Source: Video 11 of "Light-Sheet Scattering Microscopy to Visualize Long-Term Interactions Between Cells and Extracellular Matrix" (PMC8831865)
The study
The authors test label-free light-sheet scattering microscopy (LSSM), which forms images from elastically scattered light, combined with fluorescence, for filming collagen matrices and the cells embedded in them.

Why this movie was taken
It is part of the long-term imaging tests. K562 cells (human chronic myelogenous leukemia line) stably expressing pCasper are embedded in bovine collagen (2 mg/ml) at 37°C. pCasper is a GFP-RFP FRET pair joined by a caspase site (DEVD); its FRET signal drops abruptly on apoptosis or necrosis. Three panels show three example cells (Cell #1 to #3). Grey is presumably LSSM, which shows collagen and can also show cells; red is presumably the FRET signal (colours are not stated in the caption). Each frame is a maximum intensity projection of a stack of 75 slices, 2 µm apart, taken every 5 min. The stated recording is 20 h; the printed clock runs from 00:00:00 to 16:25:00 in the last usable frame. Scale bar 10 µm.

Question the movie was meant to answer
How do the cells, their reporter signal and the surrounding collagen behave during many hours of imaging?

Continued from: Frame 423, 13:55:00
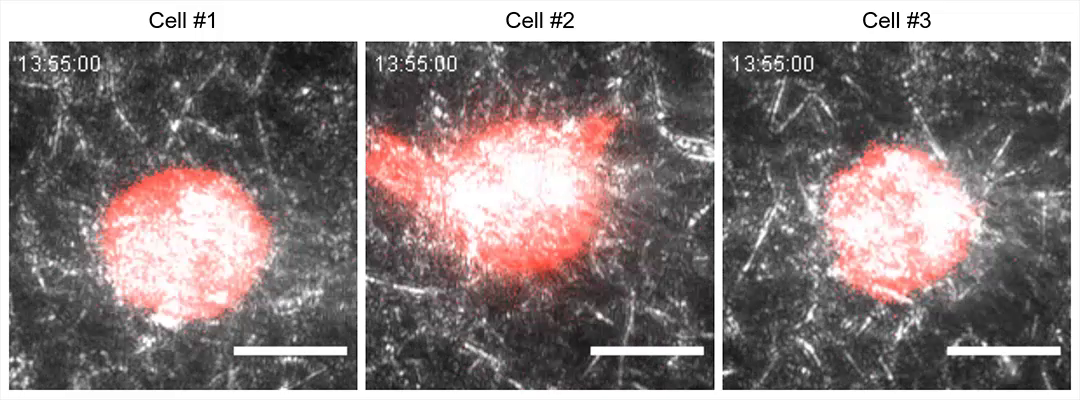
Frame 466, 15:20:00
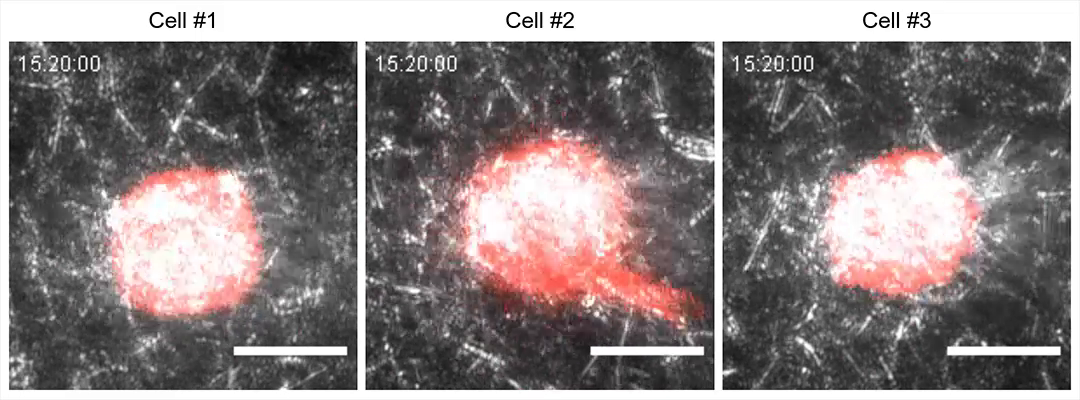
Cell #2 withdraws both protrusions by 14:00, keeps sending out short ones, and then extends its longest fully visible arm in a new direction. A spike toward the bundle and a corner near the large arm's base reappear at 14:05, with no separate reporter left at the field edge, making a neighbouring cell less likely. An arm of about 3 µm follows on another side at 14:15, two protrusions at opposite ends at 14:30, and a point at 15:00, with rounder phases at 14:20 and 14:35–14:55.

A corner at 15:10 lies close to where the narrow arm has formed by 15:20; this arm stands about 8 µm clear of the body and is roughly 10 µm long along its length. Scatter-poor cytosol fills its base while the granule-rich mass stays on the far side, so pressure probably forced cytosol through a small gel opening without carrying organelles forward. The body shifts only 1–2 µm toward the arm and the recognizable fibrils hold, so traction remains unproven.

Cell #1 forms corners at 14:50, then becomes compact. Cell #3 raises small points before smoothing. All three cells look paler in single recordings, as at 15:05 and 15:20, and recover between them, which is an imaging effect; no cell shows an abrupt FRET loss.

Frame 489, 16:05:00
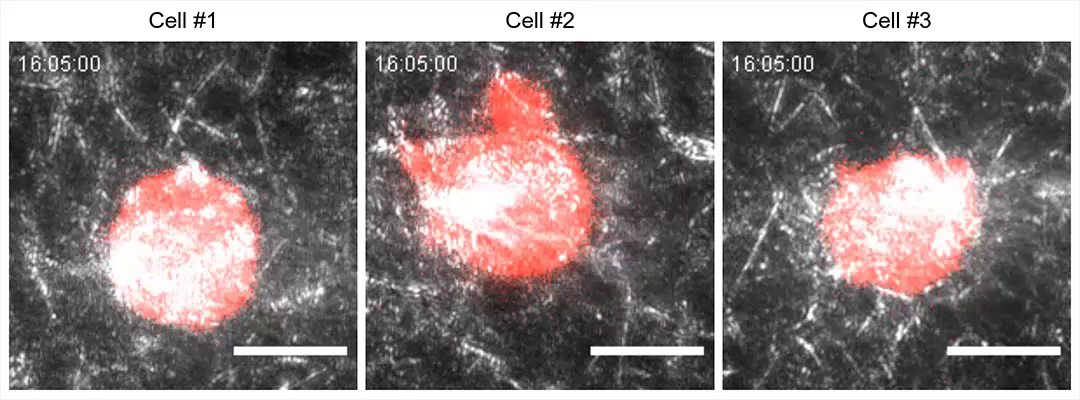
Cell #2 withdraws its long arm within five minutes, pushes a shorter one out on another side at 15:25, and by 15:30 has an arm of about 7 µm back at the site used at 15:20. That exit is used again as a corner at 15:40 and then abandoned, so the cell reuses one opening for about half an hour without turning it into a leading edge. The arm is a blunt point at 15:35, and at 15:40 two spikes face the corner. One point is left at 15:50, and the outline is smooth and round at 15:55. By 16:05 a narrow-necked, scatter-poor knob of about 5 µm stands beside a second, pointed arm.

The granule-rich mass now forms a streaked wedge on the side of the pointed arm, and the body has shifted and widened about 2–3 µm that way. Cytoplasm probably surged there under cortical contraction while cytosol filled the knob through a gel pore. Collagen at the pointed tip looks brighter and rearranged, so brief gripping or pushing is possible, but more distant fibrils hold.

Cell #1 broadens, then rounds with a small scattering-rich point; Cell #3 keeps making corners. Presumed FRET pales at 15:35 but recovers in all three, supporting an imaging effect rather than irreversible reporter cleavage.

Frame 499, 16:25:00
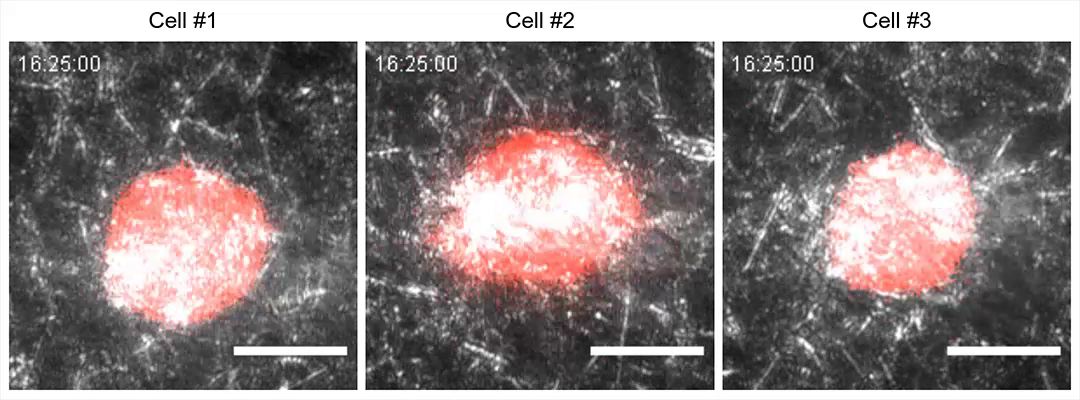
Cell #2 pulls in both protrusions, rounds up, and then stretches along a new axis, so the film ends with the cell still active but uncommitted to one front. By 16:10 the knob has shrunk to a short spike while the pointed arm persists. The cell is round at 16:15 and 16:20, then spindle-shaped at 16:25, nearly 19 µm long, with tapered ends on opposite sides.

The granule-rich mass now spans most of the long axis instead of staying behind as in most arms. Cortical contraction around the waist probably squeezed the whole body outward both ways, although two-ended pulling could look similar. Division is unsupported: the round phase was brief and no cleavage furrow is visible.

Collagen at the former arm tip loosens, consistent with brief contact, while most other fibrils hold. Cell #1 alternates between corners and rounding; Cell #3 raises and withdraws a broad two-cornered lobe. Presumed FRET persists in all three, so no death signal appears in 16 hours, and none has visibly remodelled the wider matrix.

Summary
Three K562 leukemia cells stay alive in collagen for 16 h 25 min, and they keep reshaping without migrating away; each ends within about 0.7 µm of where it began. Each carries pCasper, whose FRET should drop if caspase cuts the linker or the cell dies; the presumed FRET signal persists in all three. Cells #1 and #3 mostly change their outline, making and losing corners and small lobes. Cell #2 is mostly round at first, with single short arms from 01:10, and from about 02:40 it extends and withdraws arms ever more often. Arms longer than 2 µm are present in about 4% of recordings in the first two hours and in half to two thirds after six hours. Most do not last from one five-minute recording to the next: about one in nine is still at the same site, while the others have moved or gone. Arms touch a fibril bundle at 04:50, 11:25 and 12:30, and the longest, about 8–10 µm, forms at 15:20 and again at the same site at 15:30. The body hops by 1–5 µm between recordings but always comes back. Most arms hold reporter but little scattering, so cortical contraction probably squeezes cytosol through gel pores while granules stay behind. Actin, myosin and adhesions were not labelled, so this mechanism is inferred.

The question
The movie answers the question partly. All three cells remain dynamic and none loses presumed FRET abruptly; compare 00:00, 08:20 and 16:25. The reporter display is close to saturation throughout and bright scattering hides part of it, so slow bleaching or mild caspase activity would not show. In leukemia cells filmed elsewhere with this reporter, apoptosis raised GFP while the FRET ratio fell, and necrosis lost both signals (PMC9043813); one displayed channel cannot make that distinction. Collagen scattering climbs by about a third to a half during the first eight hours and then levels off. It climbs in all three panels, and also in the paper's T-cell film, so gel maturation or imaging is likelier than an effect of these cells. Fibrils change most in the first hours; from 08:20 those away from the cells stay within about 0.3 µm. The bundle beside Cell #2 had brightened before the cell first touched it, and it returned to its place after each contact. One thin fibril hanging from it faded between 05:35 and 06:15, the only lasting local change noted there, with its cause open. Three chosen cells, without unilluminated controls, cannot establish that imaging is harmless.

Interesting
First, Cell #2 probes far more than its neighbours. Its body moves about 1.6 µm per recording against about 0.5 µm for the other two. It may have a more contractile cortex or wider pores nearby. I am confident of the difference, but unsure of its cause. Exits are sometimes reused for half an hour (10:35–11:00, 15:10–15:40), which fits gel pores or weak cortical sites, but no direction is clearly preferred over the whole film. Cortex and membrane markers, myosin or Arp2/3 inhibition, faster imaging and gels of different pore size would test this.

Second, scattering brightens inside Cells #1 and #3 over the first eight hours, while Cell #2 changes little. Because the collagen brightens at the same time, this is weak evidence for granules or vacuoles accumulating. My confidence is low. Raw calibrated intensities, lysosome and mitochondrial dyes, and a lower light dose would help.

Third, Cell #2's rounded outline widens from about 12 to 14 µm by 08:20 and stays near 14 µm, yet no cell divides; Cells #1 and #3 show no comparable widening. It could be growing through interphase, swelling or flattening, and its edge also becomes more blurred, so part of the widening may be optical; growth is only a guess. Measuring volume from the original stacks with a cell-cycle reporter, and following more cells past one doubling time, would separate these.

